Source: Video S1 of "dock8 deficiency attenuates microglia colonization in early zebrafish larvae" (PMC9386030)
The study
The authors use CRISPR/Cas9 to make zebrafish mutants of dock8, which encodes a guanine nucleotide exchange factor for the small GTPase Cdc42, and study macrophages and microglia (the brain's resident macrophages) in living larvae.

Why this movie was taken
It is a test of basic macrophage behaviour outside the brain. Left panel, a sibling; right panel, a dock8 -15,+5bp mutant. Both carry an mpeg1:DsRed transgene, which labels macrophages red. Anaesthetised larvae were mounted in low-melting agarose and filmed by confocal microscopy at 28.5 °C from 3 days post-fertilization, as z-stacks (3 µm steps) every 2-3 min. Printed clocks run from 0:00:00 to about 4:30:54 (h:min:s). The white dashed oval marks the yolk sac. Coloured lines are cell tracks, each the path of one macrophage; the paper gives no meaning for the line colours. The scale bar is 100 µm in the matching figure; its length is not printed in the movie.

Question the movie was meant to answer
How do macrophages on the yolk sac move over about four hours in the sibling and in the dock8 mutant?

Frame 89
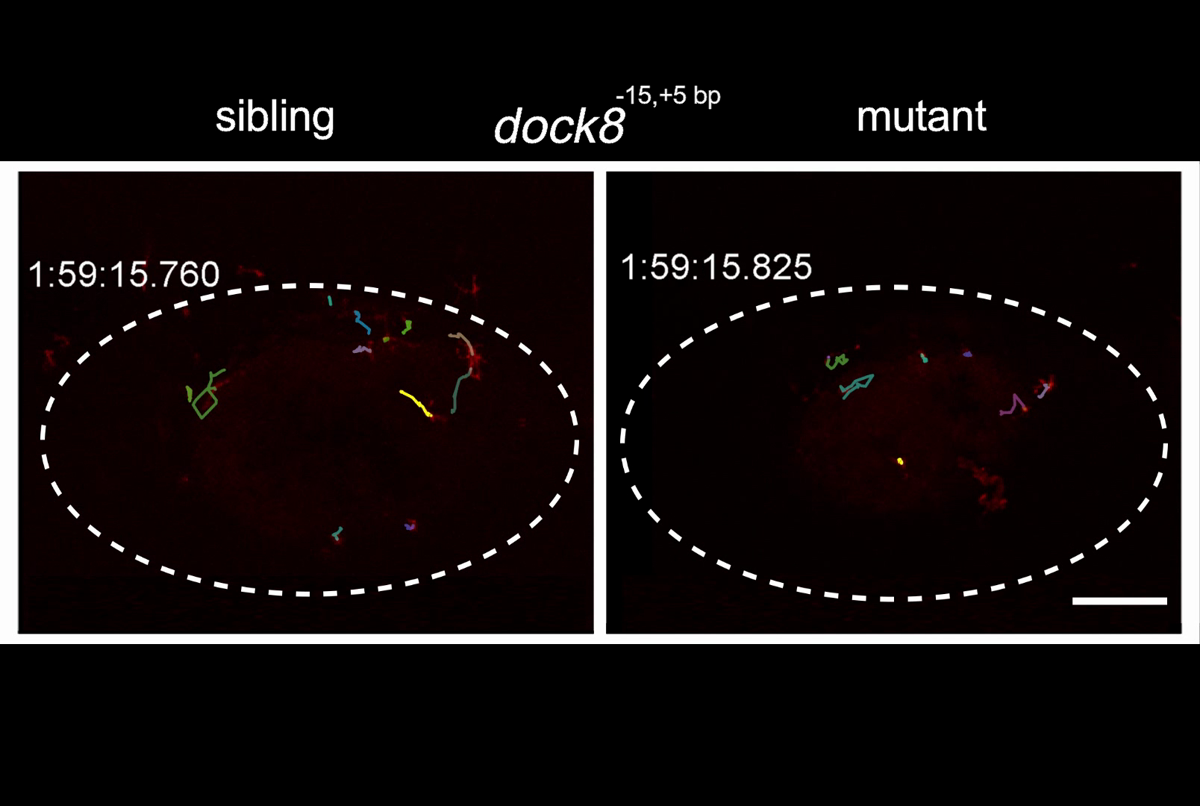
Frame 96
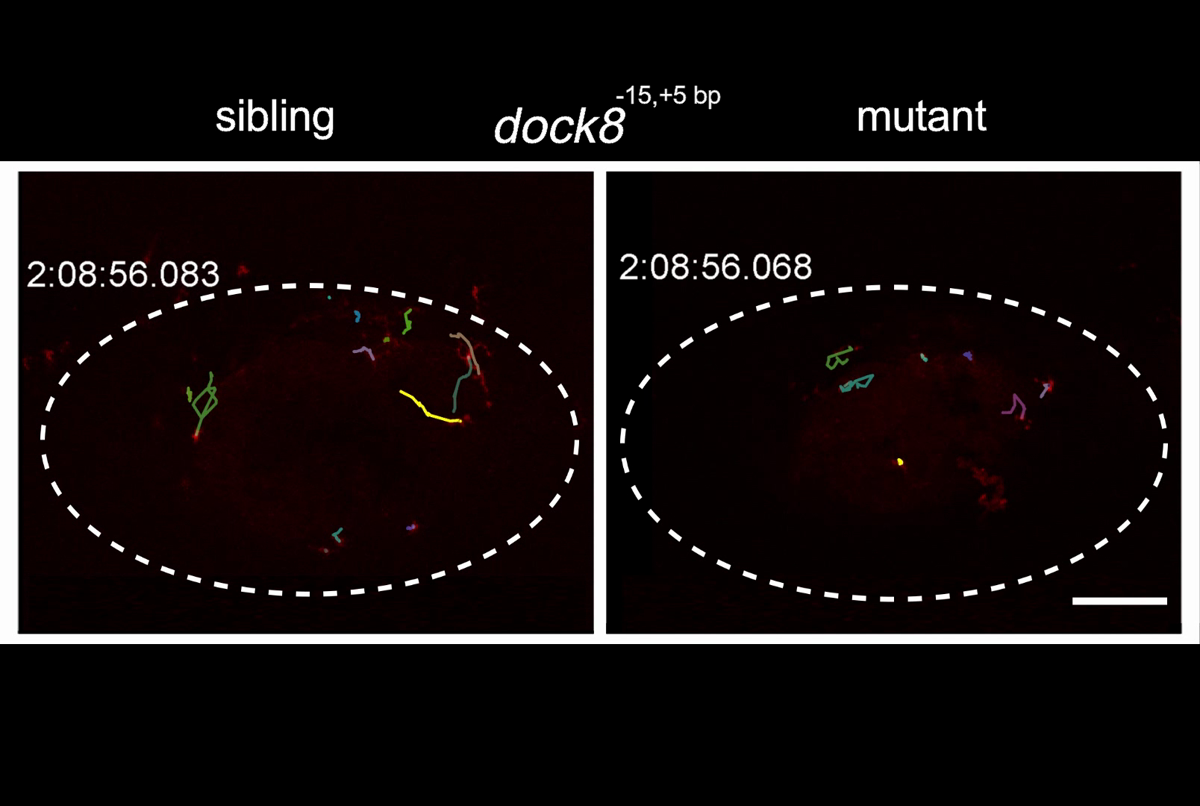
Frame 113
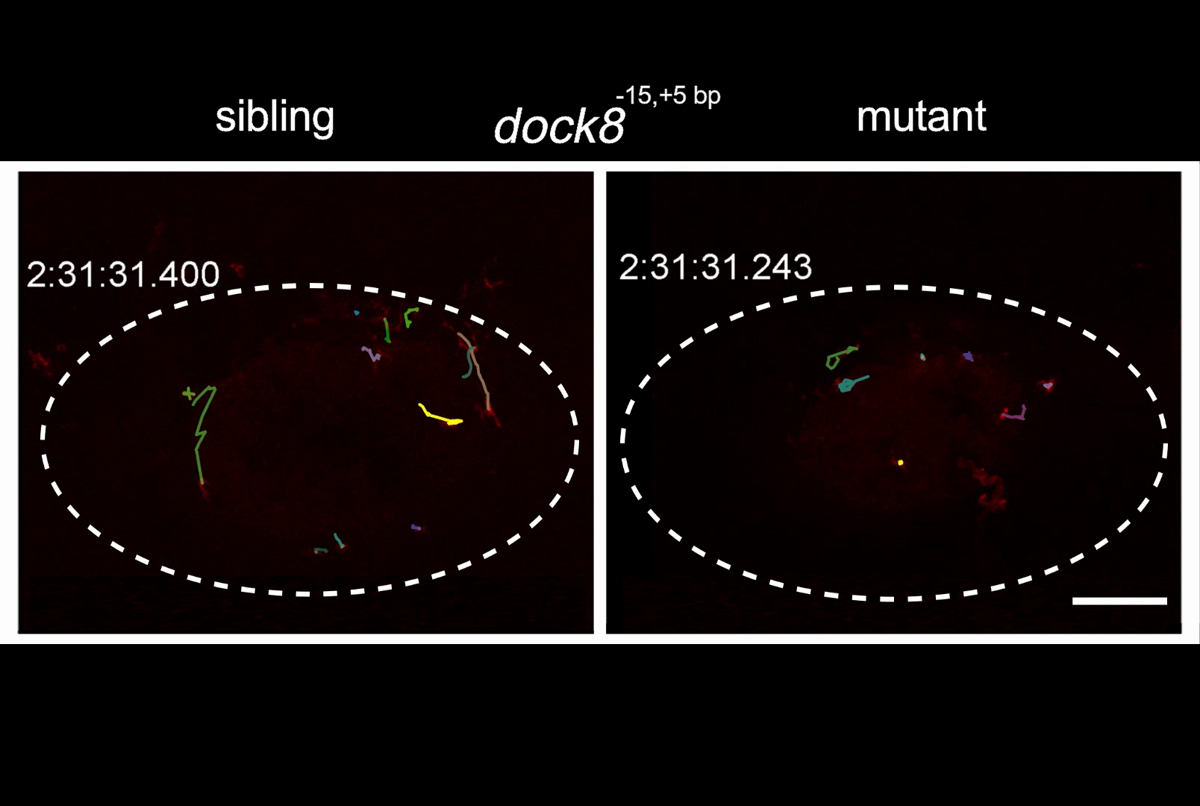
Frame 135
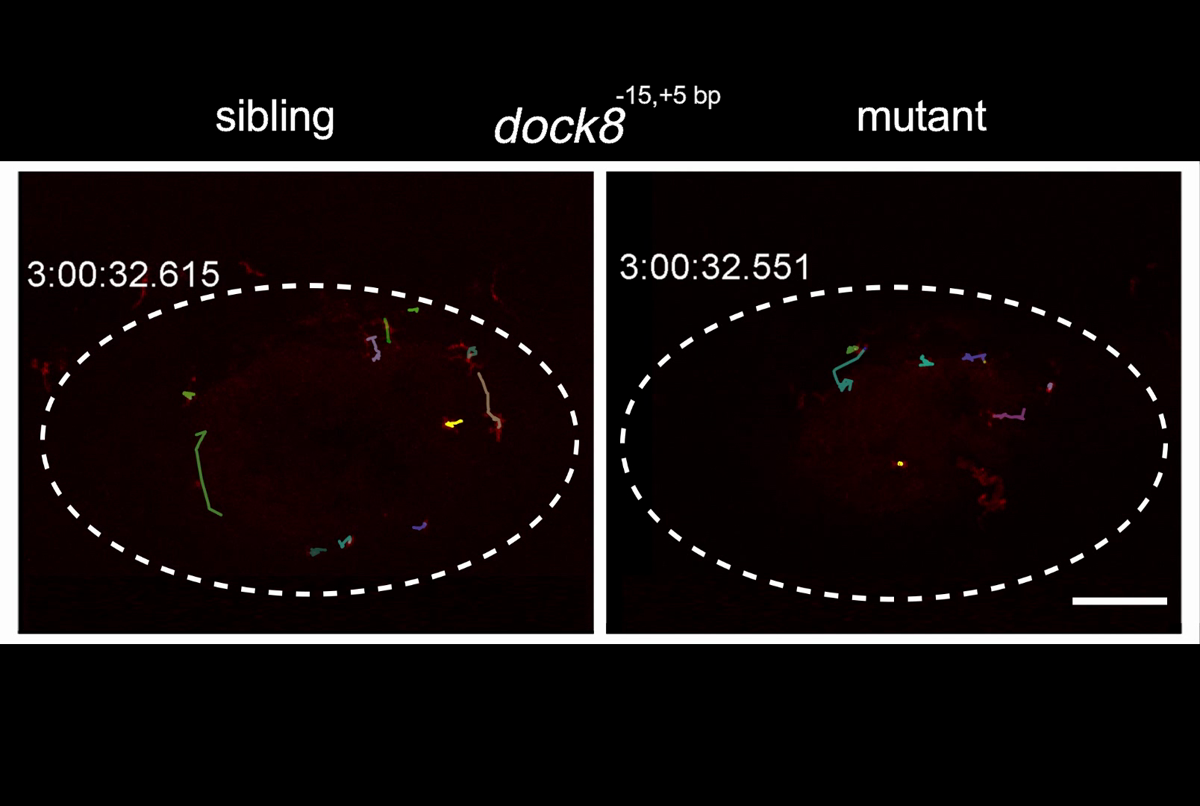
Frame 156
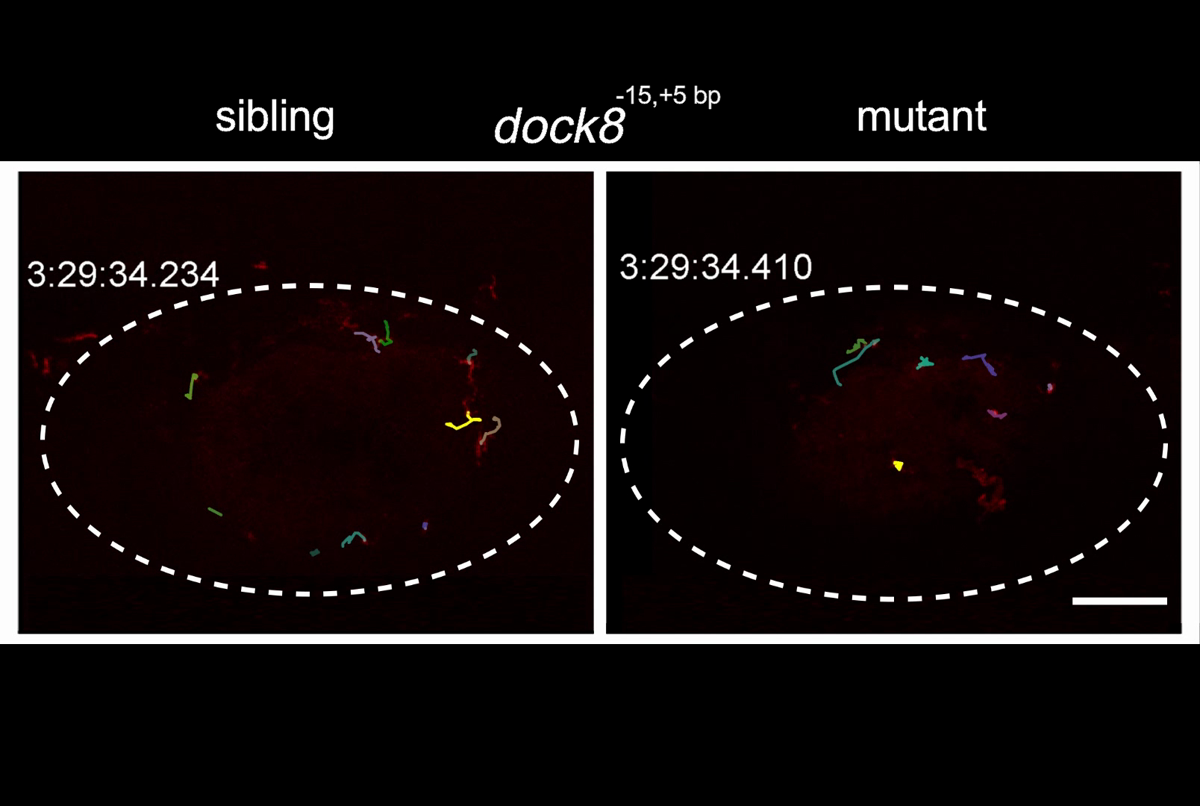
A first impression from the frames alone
Sibling approaches are followed by departures, often with the cells exchanging places, while a mutant pair stays together for about an hour. Seen: the branched sibling cell creeps up the flank while its neighbour comes down, their DsRed crowds together around 1:56-2:09, and one then runs past the other along the same strip of yolk. Later a third cell reaches that runner (about 3:13-3:29). One then turns up the flank and the other leaves inward over the ground the first came from. When the first nears the upper cell (about 3:55-4:05), the upper cell steps outward. That is three approaches, each followed by separation. In the mutant, a runner arrives beside a nearly still neighbour at about 3:00-3:04 and leaves only after about 3:58. Known: fly macrophages repel on contact, which spaces them out. Inference: sibling macrophages may displace one another, and Dock8-Cdc42 could help a cell turn a contact into a new front. The earlier notes treated these events as separate chance crossings. With three events and one mutant pair, coincidence is a serious alternative, and so is a swap of track identity while signals overlapped.

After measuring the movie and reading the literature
Three macrophages meet and part; repulsion not shown
On one normal fish larva's yolk, three immune cells met in pairs and parted in 3 of 3 meetings, but no sooner than their own wandering predicts, and a fourth normal pair stayed close for about an hour, as the single dock8-mutant pair did.

Two deciding tests come first. Separation faster than chance was tested and not found. Longer contact in mutants than in siblings cannot be tested with one mutant pair.

Macrophages that meet can push off one another; in fly embryos this spaces them out. The first reader proposed the same for sibling zebrafish yolk macrophages, with dock8 mutants doing it less well.

The meetings are real. On the sibling's right flank a macrophage coming down (peach) met a branched one creeping up (teal); their DsRed fused at frames 91-95 and they lay 67 um apart by frame 117. A third cell (yellow) crawled out to peach, then turned up the flank while peach left inward. Yellow next came within about 20 um of teal, which stepped outward. That is 3 partings in 3 meetings, among the same three cells. In the mutant, one cell ran up beside a slow neighbour at about frame 134 and left after about frame 180.

What is missing is evidence that contact caused the parting. I slid the same tracks past each other in time, so the cells could not have met. Real stays fell at the 34th to 63rd percentile of such stays in 3 of 3 pairs. A cruder version agreed, except that yellow and teal parted slightly early at the wider distance. In the first event both cells, as tracked, kept going; in the second, parting was slower than approach. 'Exchange of places' is uncertain because the fused bodies cannot be told apart.

One measurement goes the reader's way: the mutant pair stayed close longer than its own shifted tracks (94th-100th percentile). But it is one pair, noticed because it lingered, and the two were already neighbours. A fourth sibling pair stayed 13-35 um apart for about 58 minutes, so the genotype contrast fails within this movie. One sibling microglia pair in Video S2, a different tissue, stayed close for about 100 minutes.

The paper reports slower mutant macrophages moving in close range, and nothing about contacts. Fly work has already compared contact behaviour in control and cytoskeletal-mutant macrophages.

I judge the encounters confirmed, repulsion unsupported and a Dock8 role untested. Chance crossing, with local lingering of slow cells, is my best explanation at about 70%. The null rests on few cells and an up to 15 um reading error, so a modest repulsion is not excluded.

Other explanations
(a) Contact repulsion or displacement between these sibling macrophages: about 15%. For: fused DsRed, turns in events 2 and 3. Against: stays no shorter than the null in 3 of 3, pass-through as tracked in event 1, a lingering pair. Stacks every 3.2 min cannot resolve the roughly 2-min stages of fly contact inhibition.
(b) Such a response, weakened in dock8 mutants: about 8%, counted within (a). For: the mutant pair's long stay. Against: 1 pair, already neighbours, chosen for lingering, and matched by 1 sibling pair.
(c) Track identity swap during overlap: modifies the others. About 35% that at least one 'exchange' is really a bounce (f91-95 is one fused body); that would help (a).
(d) Shared guidance or a sticky site on the yolk: about 10%. For: cells reuse the same flank path; the mutant pair stays at one spot. Against: no cue or substrate is labelled.

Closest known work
Nearest: PMC8321020 (Solis-Lemus 2020, opened in passages): turning and 'time in clump' after macrophage contact in control and Shot-mutant fly embryos; time in clump did not differ, turning differed only in a selected subset. Same question; different animal and gene. What would be left as new is zebrafish macrophages and Dock8, which this movie does not establish.
PMC4398973 (Davis 2015, opened): fly haemocytes repel after lamella contact in timed stages of about 2 min.
PMC4761371 (review, opened in passages): contact inhibition in haemocytes, neural crest and others.
PMC6451432 (opened in passages): Il34 affects zebrafish yolk macrophage distribution; no contact analysis in the passages read.
PMC9386030 (source, opened): speed and range only.
Eight title-and-abstract searches found no paper on contact repulsion in zebrafish macrophages or its dependence on Dock8.

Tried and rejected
Frame differencing to find duplicates (202 frames, 90 changes, some partial redraws). Magnifying red alone to separate bodies in event 1: failed. Automatic heads for mutant violet and magenta were missing for the pair, so that pair is not used. Early teal-yellow distances (f28-71) dropped because the teal head was stale; the first null included that stretch, so I repeated it from f74 with snapped heads. Lilac-green after f153 dropped because the lilac track stopped. No null could be made for lilac-green (too short). Wider contact statistics: too few collisions.

